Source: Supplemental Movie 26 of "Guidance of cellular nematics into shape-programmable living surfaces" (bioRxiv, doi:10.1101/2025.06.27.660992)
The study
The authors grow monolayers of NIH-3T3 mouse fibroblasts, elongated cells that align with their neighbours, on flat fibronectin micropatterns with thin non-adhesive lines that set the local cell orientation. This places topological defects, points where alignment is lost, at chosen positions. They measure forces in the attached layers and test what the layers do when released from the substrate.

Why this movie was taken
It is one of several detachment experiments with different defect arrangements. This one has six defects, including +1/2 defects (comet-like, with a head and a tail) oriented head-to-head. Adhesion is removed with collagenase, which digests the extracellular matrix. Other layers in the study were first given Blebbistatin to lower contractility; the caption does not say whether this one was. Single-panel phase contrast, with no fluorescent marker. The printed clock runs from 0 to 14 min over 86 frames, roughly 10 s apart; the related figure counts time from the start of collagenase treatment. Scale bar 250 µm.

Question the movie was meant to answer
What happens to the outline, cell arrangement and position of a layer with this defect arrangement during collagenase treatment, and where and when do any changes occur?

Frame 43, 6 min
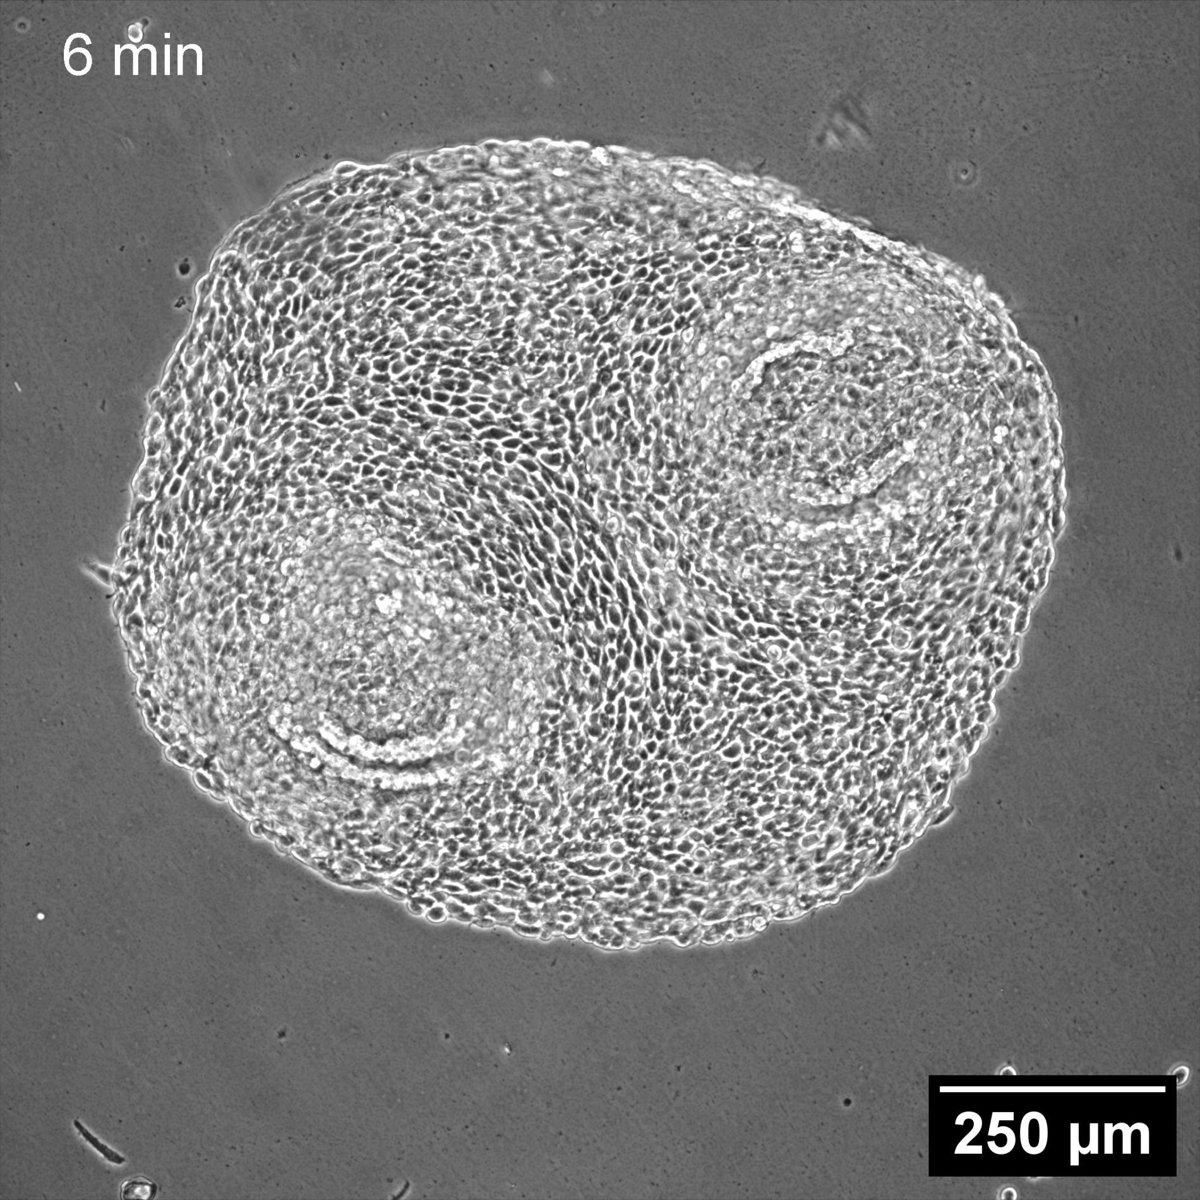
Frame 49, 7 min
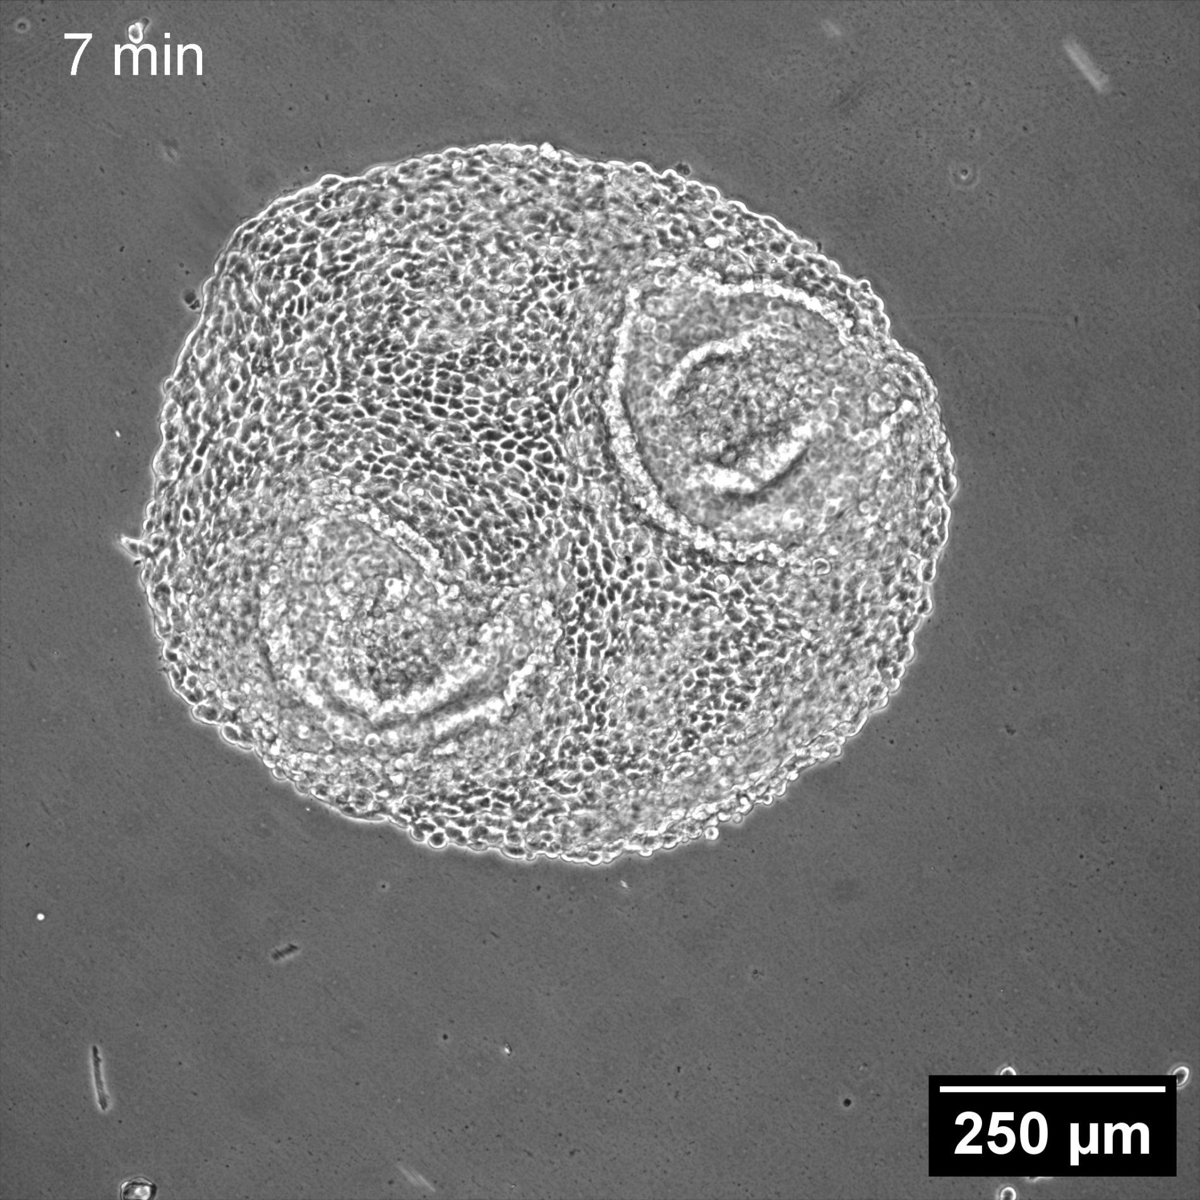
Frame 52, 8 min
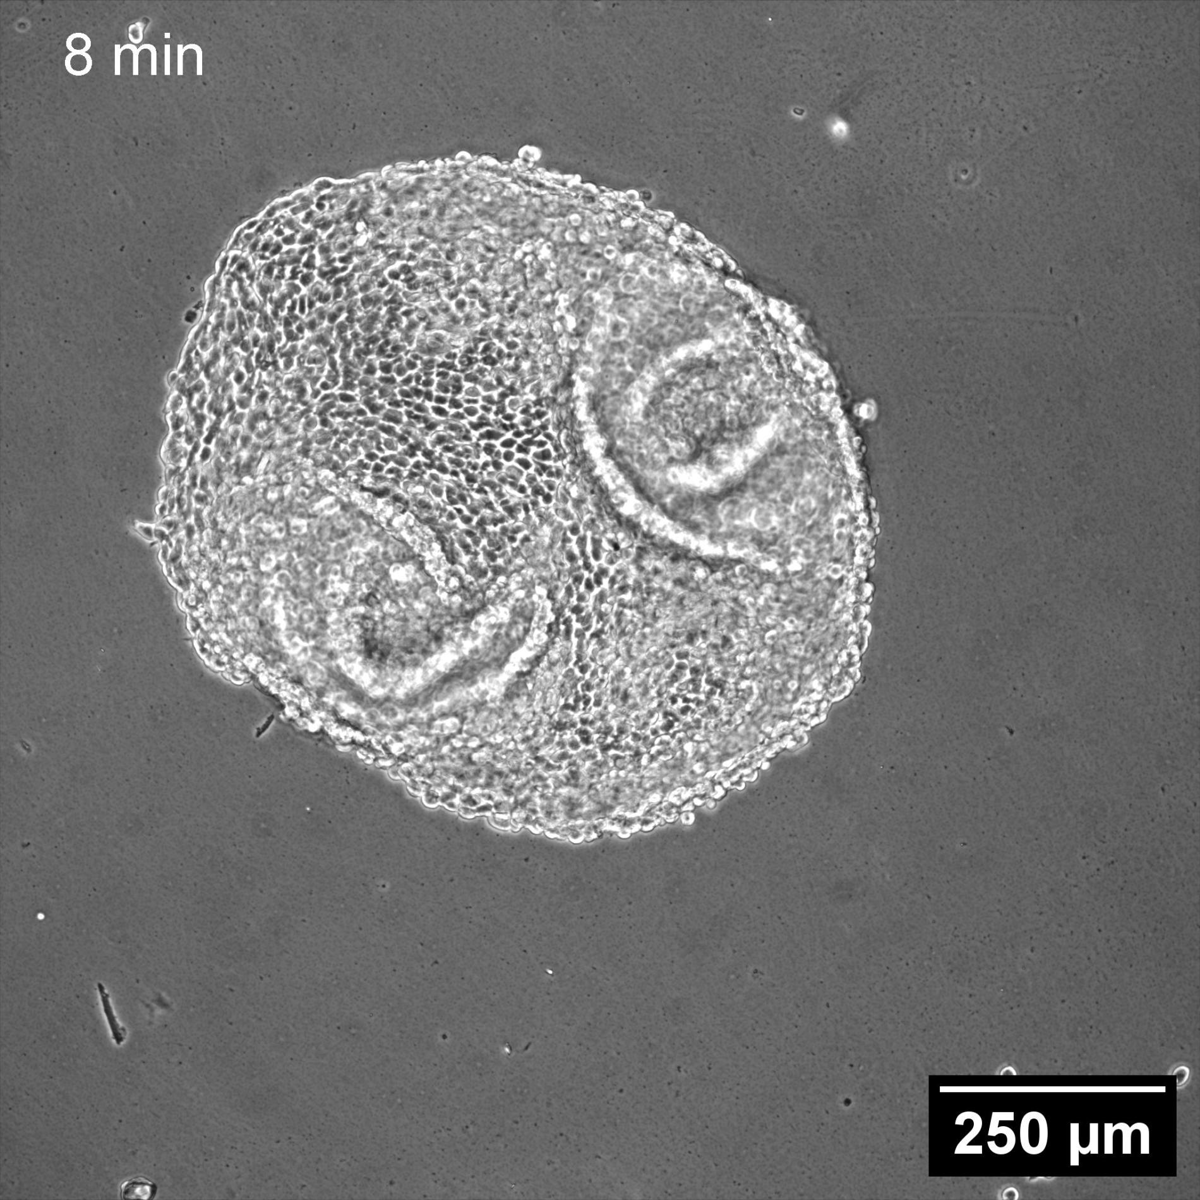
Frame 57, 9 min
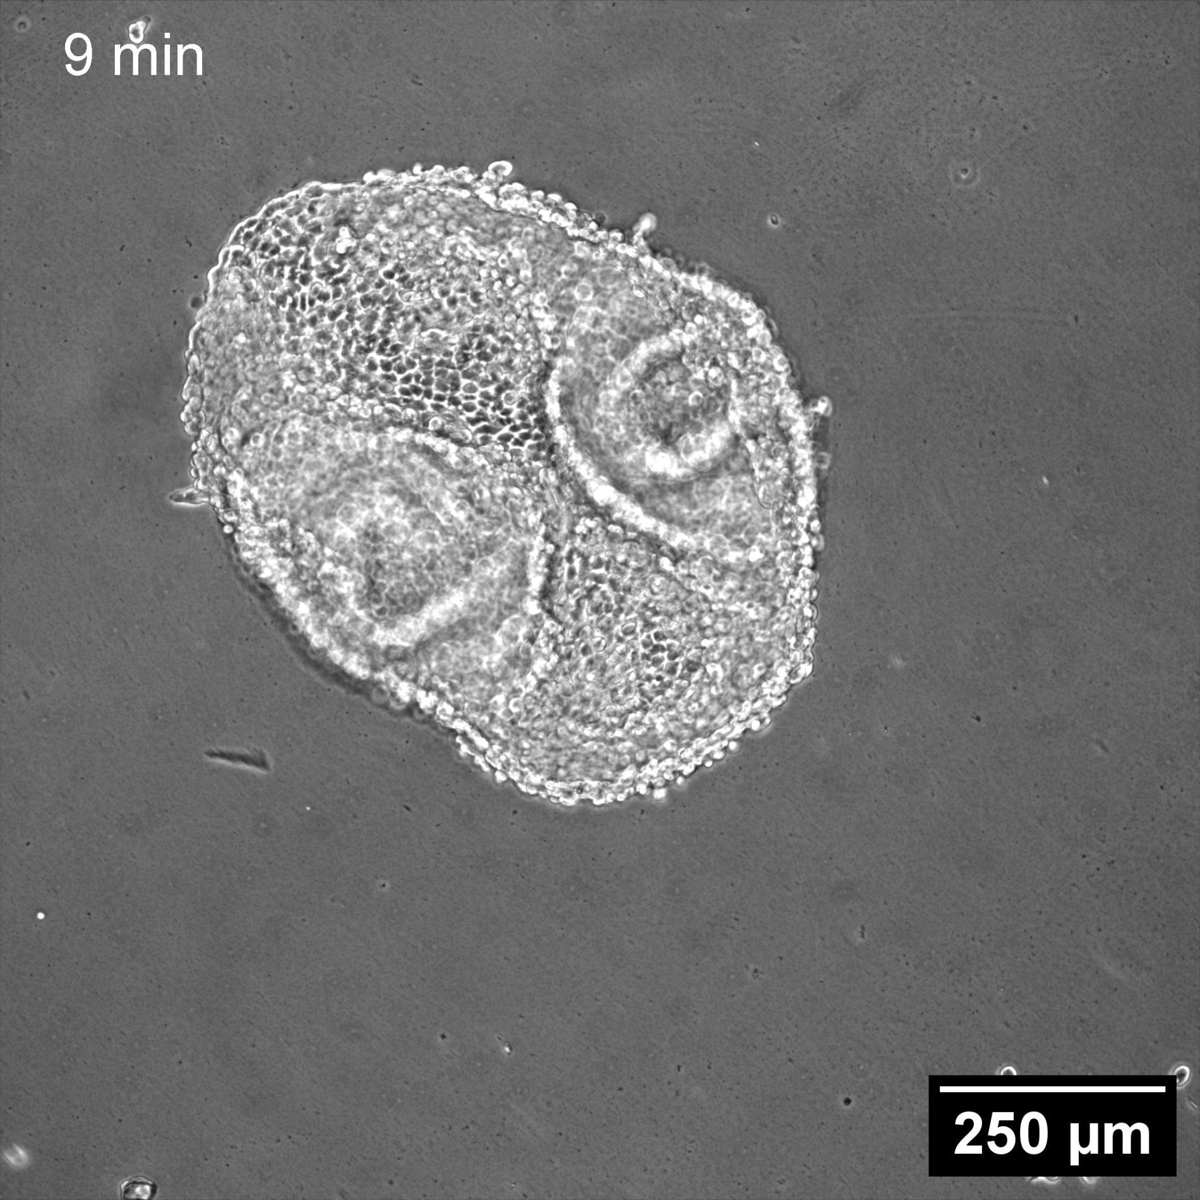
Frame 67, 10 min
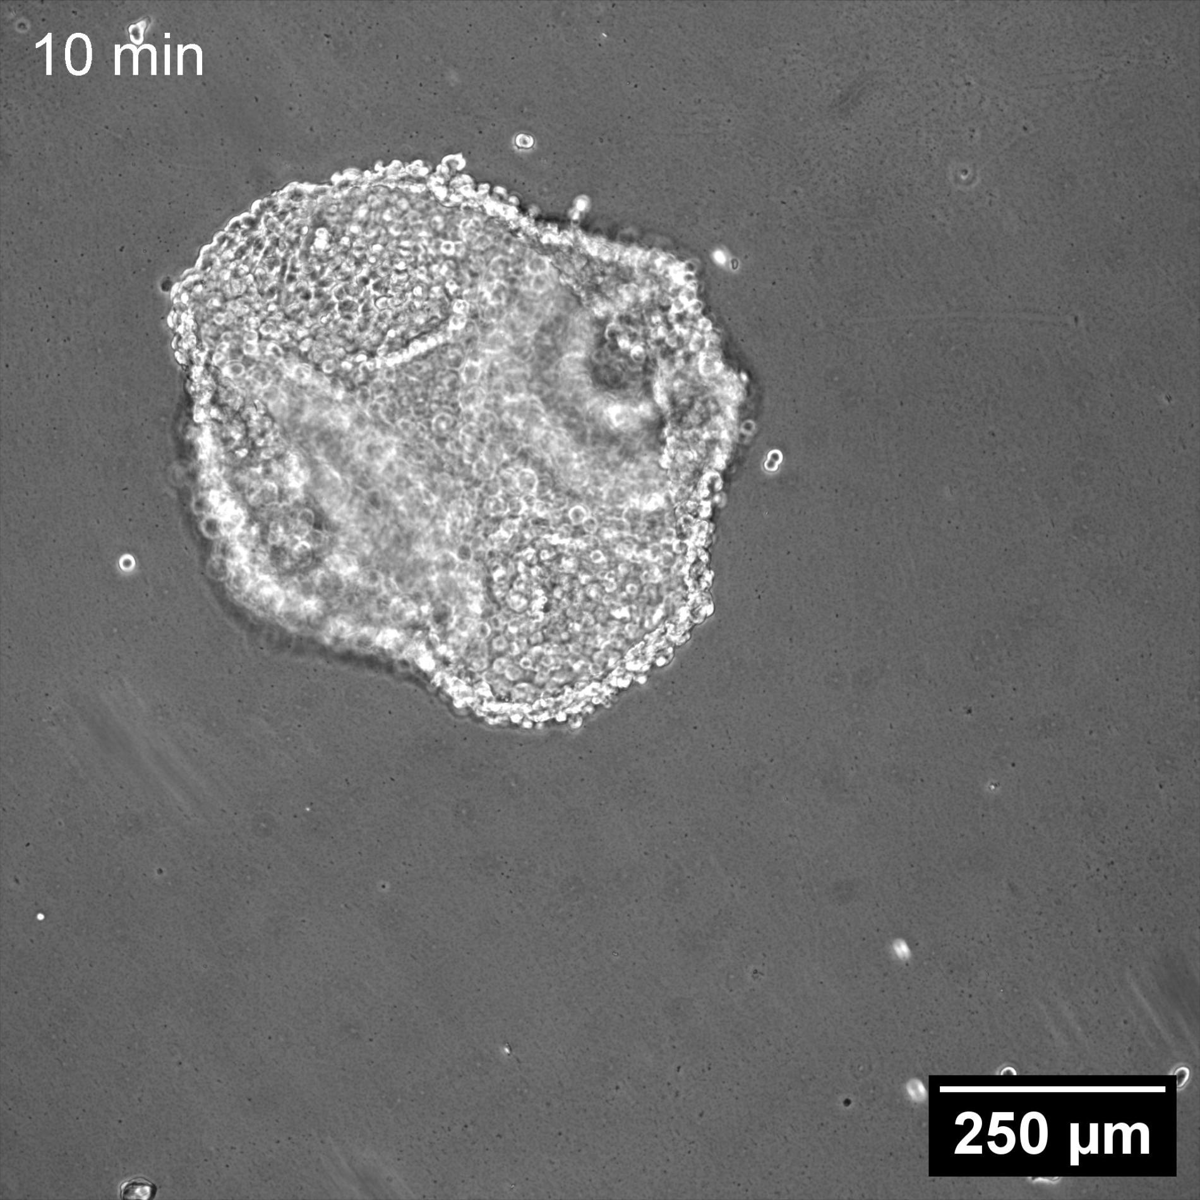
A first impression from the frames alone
Each bulge may be a raised or sunken ring with an inverted centre, not a simple dome. Seen: in the far whorl an inner ring of creases encloses a core of small, dark, fairly sharp cells, while the band between inner ring and outer crease is pale and full of defocused cell outlines. The core later becomes a dark pit, and the near core also darkens inside a pale band by about frames 59-64. Inference: centre and surrounding band lie at different heights or tilts, so the profile may reverse (crater or sombrero). A cap of circling cells under hoop contraction may buckle a second time once it is steep. My notes called these domes, which may be too simple.

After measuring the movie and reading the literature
Each tissue bulge may be a bowl with rim
When this fibroblast sheet peels off, at least one of its two whorls looks like a small bowl, with a sharp and probably low centre inside a blurred and probably raised rim, a shape the authors already call a bowl-shaped invagination and show in a 3D section.

No height map or through-focus series of this layer exists, so everything about height below is inferred.

A fibroblast layer with six defects, four of them paired into two whorls, is released by collagenase. It shrinks and each whorl becomes creased. The first reader suspected that the bulges are not simple domes, because the core looks sharp and dark while the band around it looks pale and blurred.

This holds for one of the two whorls. In the far whorl the core has more fine texture than the band in 8 of 8 frames, weakly in two, and is darker in 8 of 8; dark pixels agree in 7 of 8. Radial profiles of all 20 frames from 47 to 66 agree up to frame 60; later only the innermost part is clearly sharper. The near whorl fails: its core is not clearly sharper in any of 4 frames and is darker in 2, although two of those centres are hard to place. Dust on the glass stays sharp, so focus did not move.

Tissue cannot go below the glass, so blur suggests height. In the authors' two-defect movie S9, nuclei imaged at z=0 fill the sharp centre and are nearly absent from the pale ring; phase sharpness and nuclear signal correlate at 0.59-0.72 in the 4 frames tested. Two other live movies, S11 and S24, show folds without this nested ring. The best reading is that the far whorl is a bowl: low centre, raised wall, then down to the saddle.

The paper already shows this shape. It calls the whorls 'bowl-shaped invaginations'. In one fixed sample of the same arrangement its light-sheet section runs low saddle, high crest, low bowl, raised lip, and the 3D render shows rings with a central pit. Fig. S10 maps the forces before release, not the shape. 'Not a simple dome' is therefore probably right, but is not new.

The proposed cause, a dome that buckles twice, is untested and unsupported. Arcs around the core are among the first creases, at frames 42-43, with no visible dome before them; but part of an outer arc appears by 43-44, so the order is not decisive. The simulation's outline has one basin per whorl, although an outline can hide an inner reversal. Weak adhesion under the core is untested; firm pinning is excluded, since the core moves about 165 px.

The nearest independent paper found smooth mounds bending either way in detached NIH-3T3 sheets. What is left as new is the live timing in one whorl. A through-focus series at 6-9 min would decide it.

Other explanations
(1) Simple dome with a thicker or crowded core: predicts the core as the most blurred part. Against: far core sharper than band and a dip in the 3D section. The near whorl alone does not exclude it. About 12% for the far whorl.
(2) Dome that buckles a second time (first reader's mechanism): untested directly. Arcs enclosing the core are among the first creases (frames 42-43), and no earlier dome is visible. However part of an outer arc is already present at lower right by 43-44, so order is only clear on the left side, where the outer crease closes at about 45-47. S28 side outlines show one basin per whorl, but an outline can hide an inner reversal. About 8%.
(3) Core held by lingering adhesion: its centre moves about 165 px (roughly 180 µm) from 47 to 66 (positions; bar 225 px = 250 µm), so firm pinning is excluded; weak or late adhesion is untested. About 20% as a contributor, compatible with a bowl.
(4) Focus drift: excluded by sharp dust.
(5) Overhanging folds: may brighten creases; do not explain the sharp core.

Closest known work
10.1101/2025.06.27.660992 (source; relevant passages, closing text, Figs 5-7 and S10 read): same arrangement, fixed 3D shape and simulation; differs in giving no live height.
PMC13274700 (opened), nearest independent paper: NIH-3T3 sheets detached from +1/-1 defect arrays; confocal sections show smooth mounds at +1 defects, bending up or down. Same cell line and curvature principle; differs in that sheets were imaged after detachment and no ring with a dimple is described in the passages read; its figures were not viewed.
PMC4893188 (not opened; abstract excerpt): programmed curvature in nematic solids.
Left as new: only the live timing in one whorl.

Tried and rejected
Fine/mid-scale texture ratio did not separate core from band, and some circles were misplaced; replaced by overlay-checked circles and radial profiles. The near whorl, retested with overlaid rings, did not show a sharper core. My first claim that all inner creases precede all outer ones was narrowed after seeing an early lower-right outer arc. Focus drift and repeated frames rejected. No micrometre heights taken from Fig. 7A, whose section scale is not stated.

